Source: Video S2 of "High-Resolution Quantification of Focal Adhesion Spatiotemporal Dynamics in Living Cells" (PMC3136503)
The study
The authors build software that detects, outlines and tracks every focal adhesion in TIRF movies of living NIH 3T3 mouse fibroblasts and measures properties such as size, shape, intensity and position over time. They apply it to cells expressing EGFP-paxillin, EGFP-FAK or a paxillin point mutant.

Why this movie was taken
It is the example of tracking output for the mutant. The cell expresses EGFP-paxillin S178A, in which serine 178, a site phosphorylated by the kinase JNK, is changed to alanine. Cells were plated on fibronectin and imaged within 8 h of plating. Left panel: normalised raw EGFP fluorescence (grey), showing the tagged paxillin, a focal adhesion component, near the coverslip. Right panel: each detected adhesion outlined in colour; a given adhesion keeps its colour throughout, and colour does not encode a measurement. Images were taken once per minute; no clock is printed, and one movie frame per image is likely but not stated. Scale bar 10 µm.

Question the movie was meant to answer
How do individual adhesions behave over time and across a cell expressing this mutant paxillin, and how well do the software outlines follow them?

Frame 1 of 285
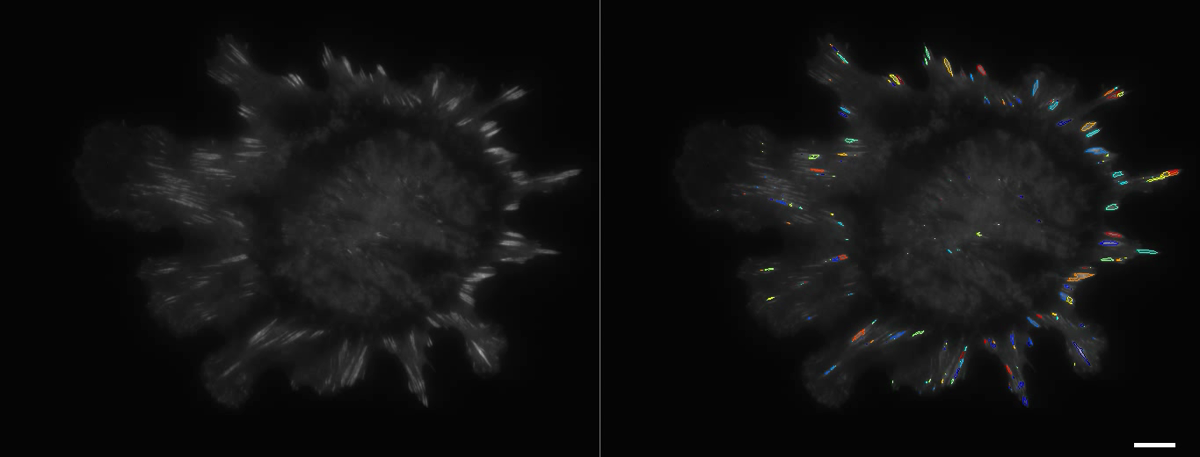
This fibroblast grips fibronectin through focal adhesions, where integrins bind the matrix outside and, through talin, vinculin and other adaptors, couple to contractile actin bundles inside. Paxillin is a scaffold in these plaques, recruiting FAK and regulators of Rac and Rho, so EGFP-paxillin S178A reports where adhesions assemble, enlarge and dissolve. In other work, adhesions form beneath advancing lamellipodia, and most turn over while some mature under myosin tension. JNK phosphorylation of serine 178 has been linked to migration and adhesion turnover. The mutant cannot be phosphorylated there, so the movie asks how adhesions behave without that signal, although endogenous paxillin probably remains.

The cell is already well spread and firmly attached, with no single dominant front. Elongated adhesions, many several micrometres long, ring its margin and point roughly radially, as expected if actomyosin pulls them inward. Broad lobes on one side carry adhesions behind a faint outer rim, suggesting protrusion beyond established anchors; the opposite margin is scalloped, with adhesions at the tips of narrow extensions, perhaps held while the edge between them retracts. The centre has mostly diffuse paxillin and few plaques. Outlines fit the bright peripheral adhesions well but miss many faint ones in the lobes. Turnover cannot be judged yet.

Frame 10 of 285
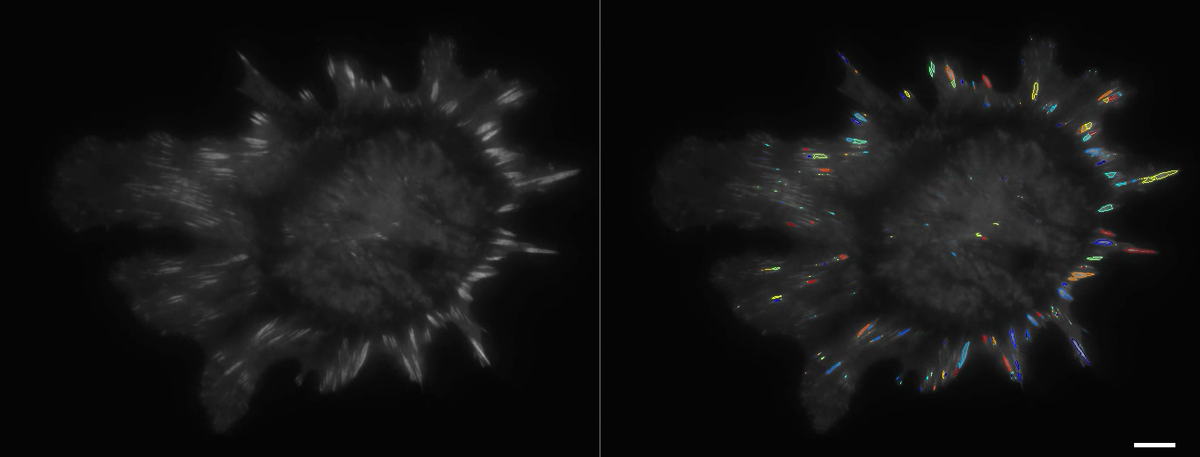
The cell is now protruding and retracting in different sectors at once. The three broad lobes on one side each push their rim out by roughly 5–6 µm, about 0.6 µm per minute if frames are a minute apart, and a new lobe spreads from the upper margin. Actin polymerisation under Rac/Arp2/3 control probably drives this advance. The fresh lamella holds only faint paxillin, so strong adhesions lag behind the edge.

Elsewhere, two lobes collapse to narrow spikes, each with an elongated adhesion still gripping its tip: the membrane withdraws faster than the anchor releases, probably under myosin pull. Another spike at the lower margin shortens as its tip adhesion is lost, so some mutant adhesions do disassemble within minutes. The scalloped side stays nearly fixed, giving no support yet to the retraction I suggested there.

Most large adhesions keep their identity, but some outlines merge and change colour where the plaque itself persists, so a track ending is not always disassembly.

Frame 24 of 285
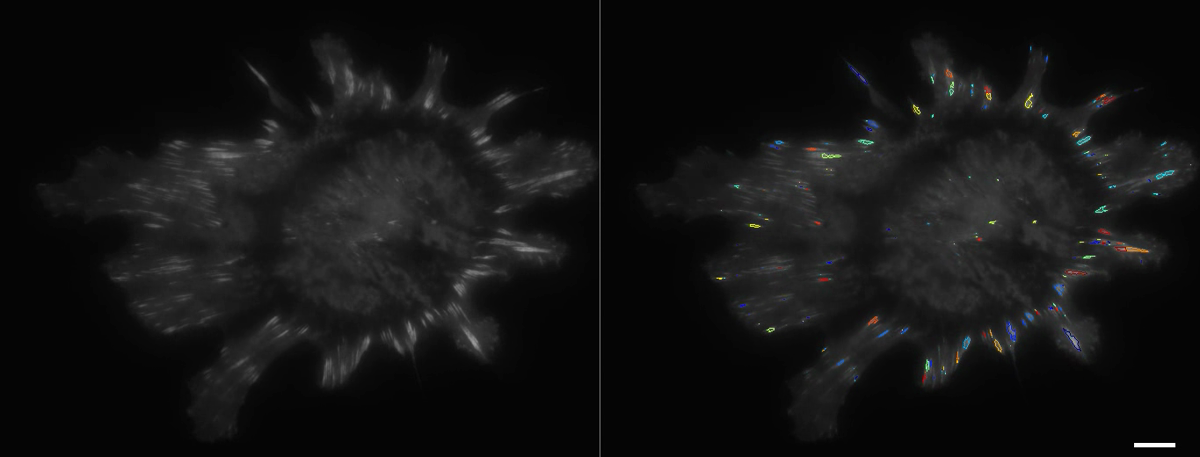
The cell now protrudes from its formerly quiet, scalloped margin, and it does so around existing anchors. Three spikes sprout thin lamella about their elongated adhesions. The largest fans out first, to roughly 15 µm wide and at least 4 µm past the old tip, where it reaches the edge of the recorded field; the other two broaden more slowly. Adhesion signalling through paxillin and FAK probably favours local Rac-driven actin assembly there, though the movie does not show this. My first suggestion that these spikes were retraction remnants loses ground: whatever formed them, they now serve as bases for advance. Small new paxillin spots appear near the largest lobe's rim, so the mutant still enters nascent adhesions.

Elsewhere, the upper-right lobe collapses to a thin spike while another upper lobe extends, and a large adhesion on a lower spike fades, leaving a thin thread: the cell still adds and removes contacts sector by sector.

The long plaques in two of the advancing spikes persist while their outlines split and switch identity, so counted births and deaths would overstate turnover there.

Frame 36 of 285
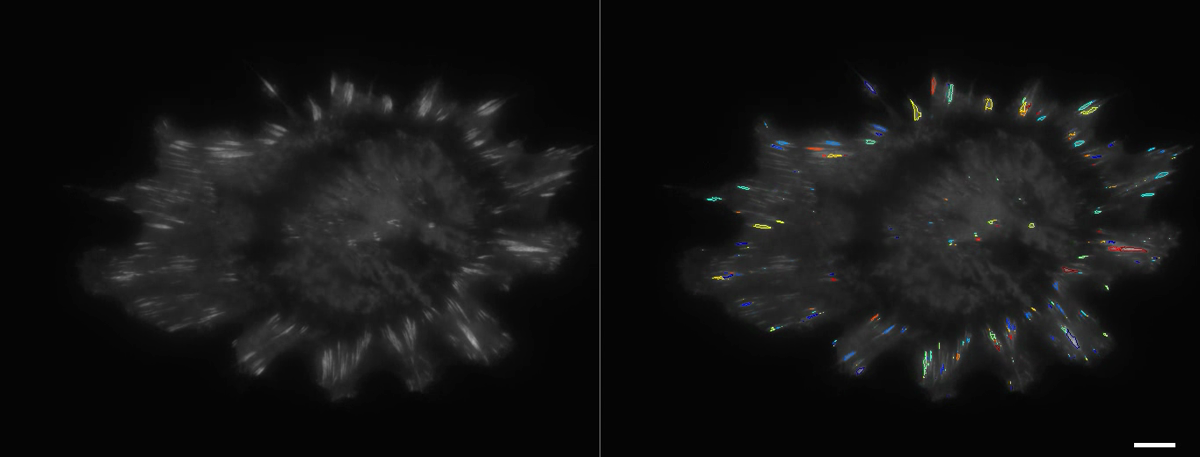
The cell withdraws its weakly anchored lobes back to stronger adhesions while spreading elsewhere. The long lower lobe narrows first, then collapses roughly 15–18 µm, mostly over the last six frames. Its distal part held little detectable paxillin; retraction now stops at a row of brighter plaques near its base. The upper-left lobe thins to a thread, and two upper protrusions shorten, one losing its tip adhesions while a plaque at its base persists. Myosin-driven contraction probably overcomes the weak distal contacts and loads the remaining plaques, which would favour their growth.

On the upper-left spike, the tip adhesion travels about 4 µm inward yet keeps one track, so mutant adhesions can slide as well as dissolve. Sliding probably combines outer disassembly with inner assembly.

Meanwhile the lower-left lobe advances about 7 µm, and lamella with new elongated adhesions fans from the lower spike that had lost its large plaque: losing an anchor does not commit a sector to retraction.

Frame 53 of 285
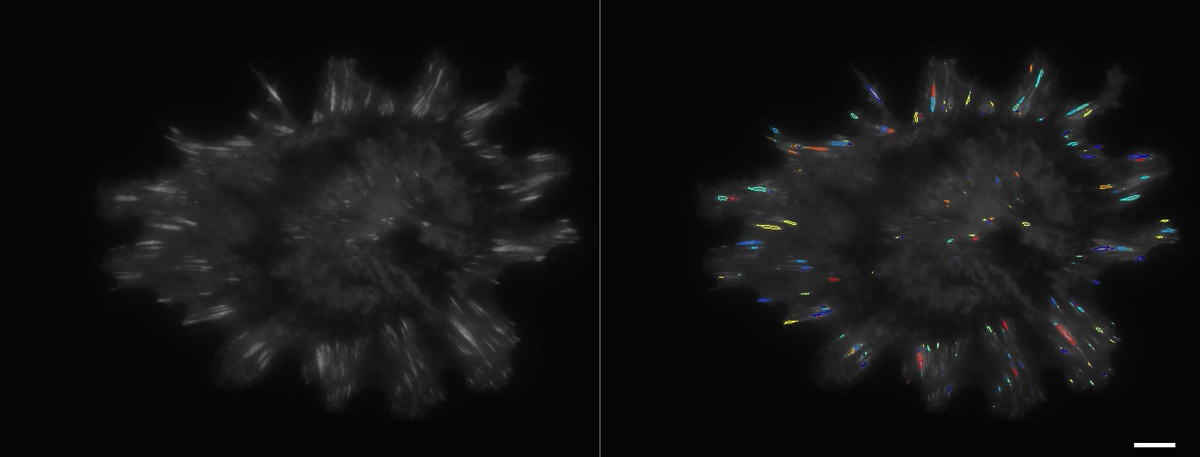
The cell swaps which sectors it extends: the upper and lower margins advance while the side that had been advancing gives way. Two lower lobes push out roughly 6 µm, with small new mutant adhesions appearing behind the rim, and two upper lobes lengthen as their plaques elongate with them. Another upper protrusion extends with almost no detectable adhesion, so actin can probably push ahead of firm attachment here.

The lower-left lobe holds its reach until about frame 46, then pulls back 5–6 µm by frame 53, gathering speed to roughly 1 µm per frame. Stronger plaques near its base persist, a second case of weakly anchored lamella giving way, though here progressively rather than all at once. The upper-left spike gains a lamella, then loses it, while its adhesion persists under one track: the anchor outlives a whole protrusion–retraction cycle.

In the large plaque on the opposite side, the outline splits and changes identity although the paxillin remains, again warning against reading lifetimes from tracks alone.

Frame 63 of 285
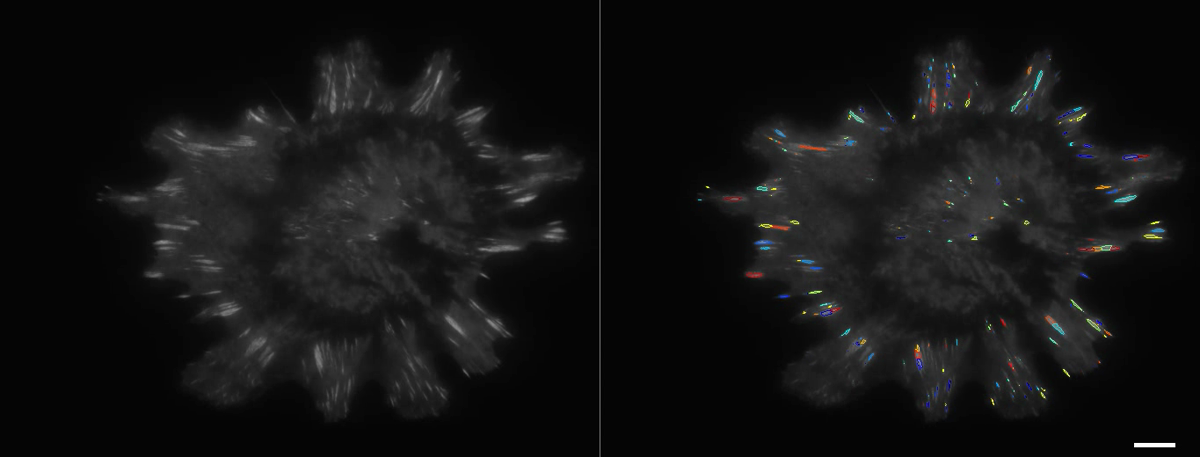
The cell pulls back much of its left margin, and the withdrawal both strengthens and removes anchors. As the lower-left sector retreats roughly 8–10 µm, mostly before frame 60, faint paxillin spots near its rim travel about 7 µm inward and become one bright tip plaque. Myosin load probably reinforces this contact, perhaps by recruiting more adaptors, though spots merging or crowding together could also brighten it.

On the upper-left spike, the plaque that survived the last cycle takes the opposite course: it thins, slides toward the body and largely dissolves, leaving a thread-like retraction fibre. So mutant adhesions can persist a long time without being permanent.

The adhesion-poor upper protrusion collapses within about five frames to plaques at its base. Meanwhile the broad upper lobe gains parallel adhesions as it advances, and the leftmost lower lobe extends several micrometres.

In the thinning left lobe, two neighbouring outlines become one although its paxillin persists, again a false track ending.

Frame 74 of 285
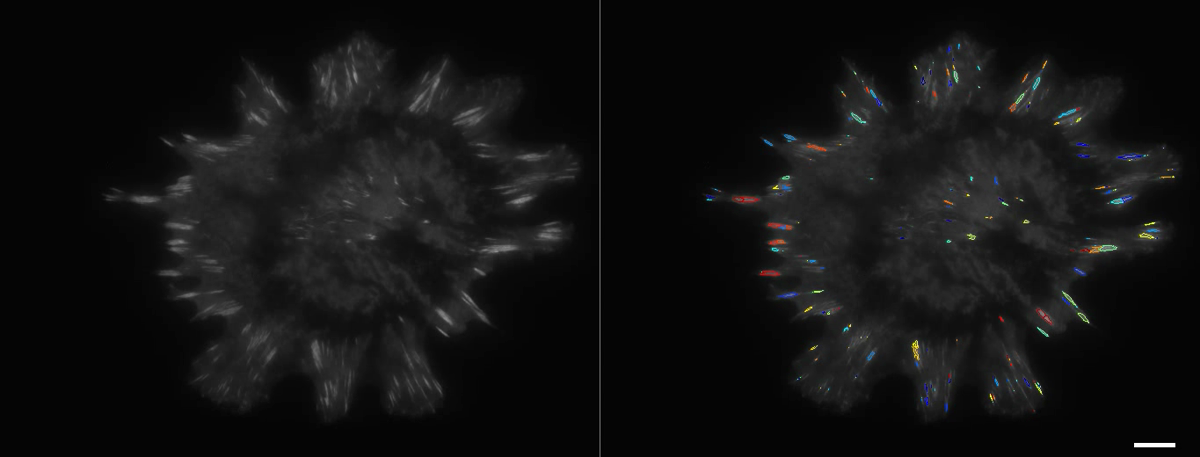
The cell rebuilds protrusions where it had recently retreated. On the upper-left side, mutant adhesions appear along the retraction fibre by frame 65 and join into a long radial array; lamella then fills in around it. The fibre probably keeps membrane and integrins attached to fibronectin, giving actin and new plaques a ready track. The adhesion-poor upper lobe also returns, spreading roughly 8–10 µm beyond its basal plaques at a fairly steady pace from about frame 65, again with little bright paxillin in it.

On the opposite lower side, a lobe loses its distal spot and the lamella between its long plaques withdraws over about seven frames, leaving them on narrow spikes. Myosin probably clears the weakly attached membrane first.

The left margin contracts more slowly: one tip plaque slides about 4 µm inward at a nearly steady 0.35 µm per frame, keeping its track. Nearby, two adjoining outlines fuse by frame 72 although paxillin remains.

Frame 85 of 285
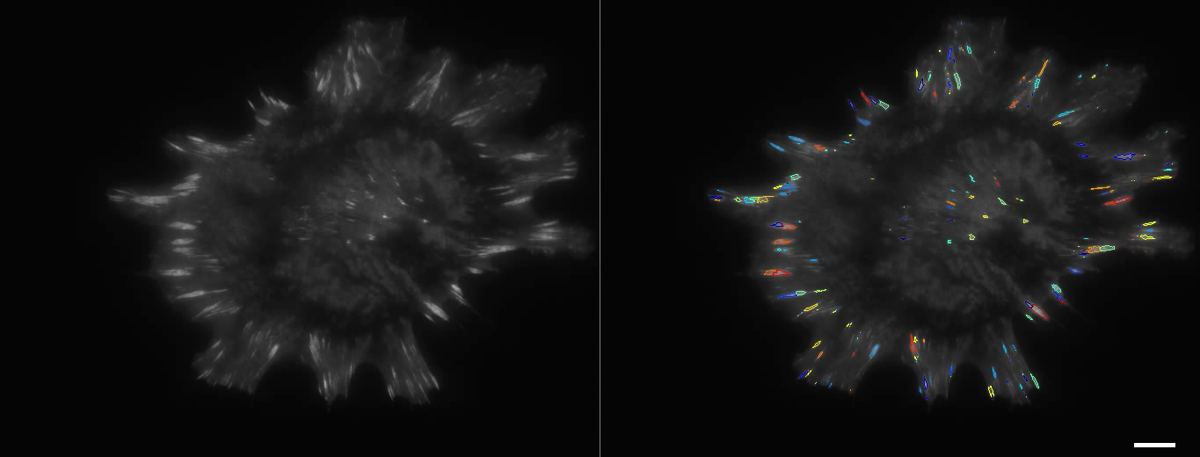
The cell loses the rebuilt array on its upper-left spike: the tip holds until about frame 76, creeps back, then collapses mostly after frame 81, withdrawing roughly 8–10 µm in all. The thin mutant adhesions crowd into short, brighter plaques at the base. Reoccupying a retraction fibre therefore did not secure this sector; its narrow contacts probably failed under myosin load before they could mature.

The lower lobes also draw back, by about 3–5 µm. Their rims become more concave between plaques, and paxillin brightens at some corners, consistent with tension concentrating on the remaining anchors. On the nearby lower-right spikes, the long outer plaque shortens and its paxillin shifts inward, leaving a thin thread.

Meanwhile the upper and right lobes advance by several micrometres. The adhesion-poor upper lobe, which collapsed before, now acquires a few small distal adhesions, perhaps a firmer hold.

On the far-left spike, lamella broadens around a persistent plaque, whose single outline breaks into several by frame 83: another false track ending.

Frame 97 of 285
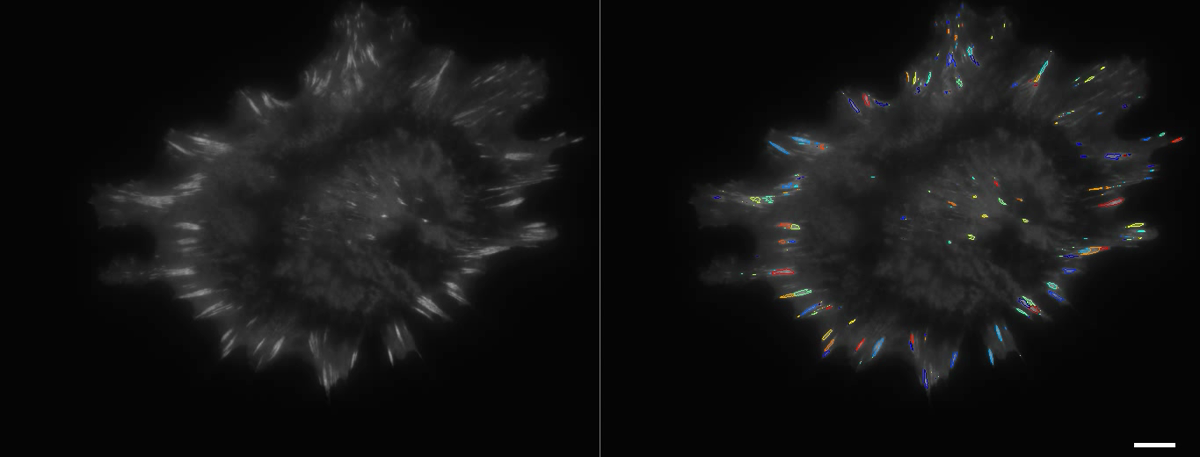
The cell releases its lower and right-hand lobes while protruding on the left. In the lower-right lobe the rim withdraws roughly 10 µm as both corner plaques fail: one shrinks in place by about frame 91, while the other slides inward at about 0.6 µm per frame under one track, dwindles, and is lost by frame 97. Basal plaques persist, and one enlarges, consistent with load passing to them. The tension-bearing corners noted earlier were therefore not durable anchors. The right lobe also shortens by about 8 µm, mostly after frame 91.

On the left margin, lamella fans out around the persistent far-left spike, and a second lobe grows about 8 µm from beside an established plaque, again with little bright paxillin inside.

The once adhesion-poor upper lobe now holds its reach and fills with parallel, elongated adhesions, supporting a firmer hold.

At the right lobe's base, two outlines fuse by frame 89 and then split again over persistent paxillin.

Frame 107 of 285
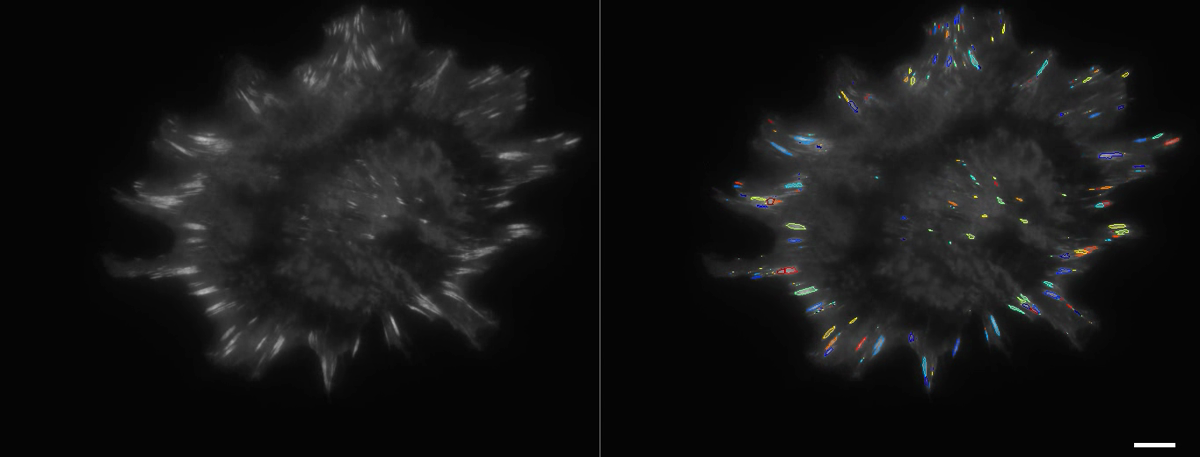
The cell re-extends the sector beside its released lower-right lobe. Lamella pushes past the established plaques from about frame 98, advances 8–9 µm by frame 105, then stalls. At a little over 1 µm per frame, this is roughly twice the pace of the first lobes but no faster than the earlier refilling of the upper-left fibre; local actin assembly probably drives it, perhaps helped by eased load nearby. Small mutant adhesions appear in a row along one side by frame 104, but much of the lobe remains poorly anchored. The released lobe next to it loses the rest of its lamella, so neighbouring sectors move oppositely.

Elsewhere, the upper-left lobe advances several micrometres while the far-left fan loses lamella and narrows around its plaques. The lower lobe also thins to a spike whose tip hardly moves, so membrane again clears before its anchor.

The right lobe shortens by about 5 µm. One tip plaque slides roughly 4 µm inward while keeping its track, consistent with adhesion remodelling under tension. At that lobe's base, neighbouring outlines fuse by frame 105 and split by 107 although paxillin persists, again exaggerating turnover.

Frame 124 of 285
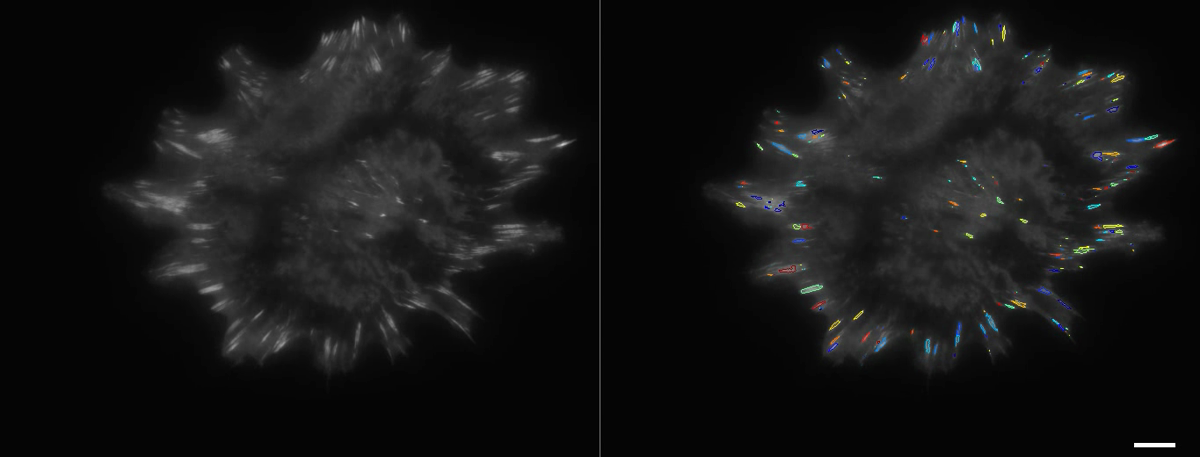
The cell strips weakly held membrane from its newest protrusions and re-spreads around plaques that remain. The lower-right burst lobe, poorly anchored when it stalled, draws its rim in by about 3–4 µm and narrows, but survives as a tapering lobe edged by plaques on both sides. Its row of small mutant adhesions joins into one elongated plaque by about frame 118, and a second row forms along the opposite edge from about frame 113. This suggests that even young contacts can decide which membrane survives contraction. The left spike below the far-left fan shortens by about 10 µm, mostly by frame 115, back to a long-lived basal plaque.

On the lower spike, the distal adhesion is lost by frame 113 and the remaining plaque draws inward, then lamella fans out around it and new plaques form alongside by frame 124. The upper-left lobe advances a few micrometres and gains distal adhesions, and the right lobe re-extends about 6 µm, mostly after frame 115.

In the far-left fan, a broad paxillin-rich plaque persists while its outlines shatter into several by frame 113, so these births and deaths are again partly a segmentation effect.

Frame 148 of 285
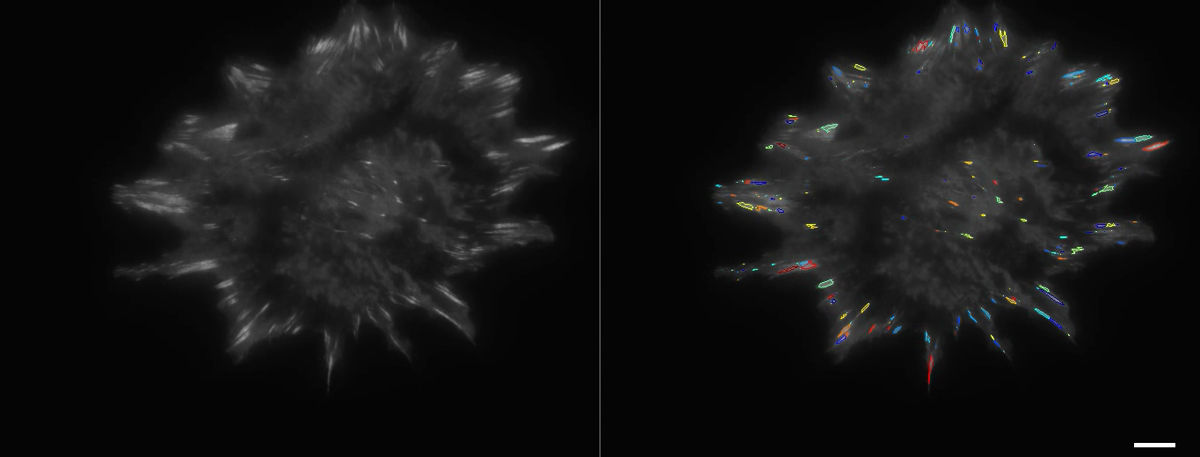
The cell turns its lower lamella back into spikes while one anchor there grows. Membrane that had re-spread around the lower spike withdraws within about eight frames, yet the spike's tip advances roughly 4 µm. By frame 132 a thin mutant adhesion reaches toward the tip, later becoming one of the longest, brightest plaques at this margin. Myosin pull concentrated on this remaining contact probably reinforces it, though growth along a persisting actin bundle would look similar.

The left spike below the far-left fan re-extends about 8 µm from its basal plaque, mostly by frame 132, then stalls as a narrow protrusion. The fan itself barely advances, but its broad paxillin patch resolves into parallel elongated plaques, consistent with contacts aligning on separate actin bundles.

In the lobe above it, a long plaque fades by about frame 136 without the lobe collapsing, so disassembly need not follow retraction. Its basal neighbour persists while two outlines fuse by frame 144; the lower spike's plaque likewise changes identity as it grows.

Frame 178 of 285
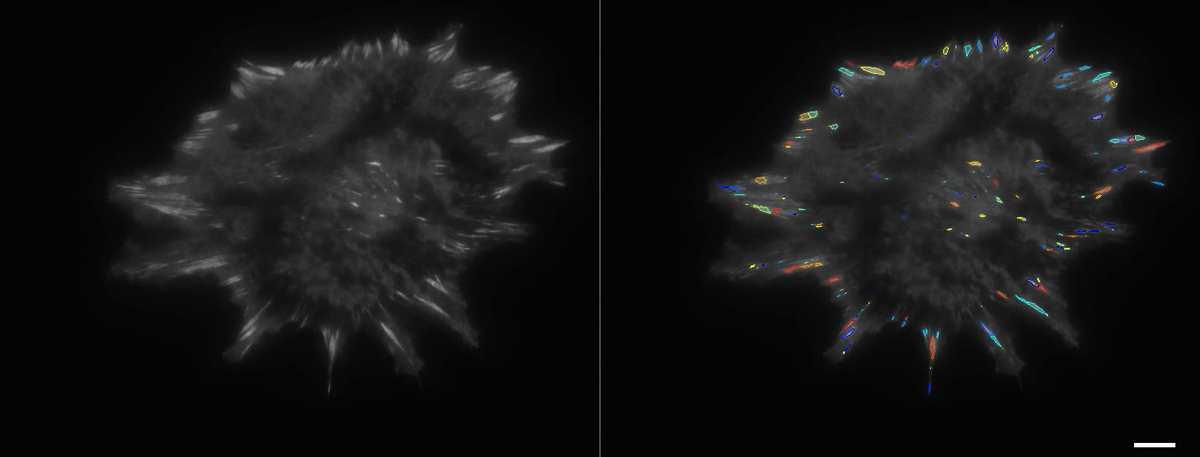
The cell now gives up an adhesion-rich sector, weakening my idea that many elongated adhesions secure a protrusion. The top lobe withdraws by at least 8 µm, first to a spike and then, by about frame 173, to a blunter rim with a row of short mutant plaques. Toward the upper left, plaques come to lie along the smooth edge, and one lengthens under a single track, perhaps loaded by a contractile actin bundle beneath that edge.

On the left lobe, tip contacts consolidate into one larger plaque by frame 163 and slide about 4 µm inward by frame 178, while the basal plaque dwindles: load and growth need not pass to the base.

The lower spike's long plaque also proves temporary; its paxillin shifts toward the base, leaving a thread whose tip hardly moves. Its neighbour gains a long plaque and then lamella, reaching about 7 µm further by frame 170. The lower-right burst lobe loses the membrane between its two flanking plaques by about frame 160, then pushes out again along one of them, while the left spike widens around its adhesions.

In the far-left fan, one lower plaque persists through several identity changes.

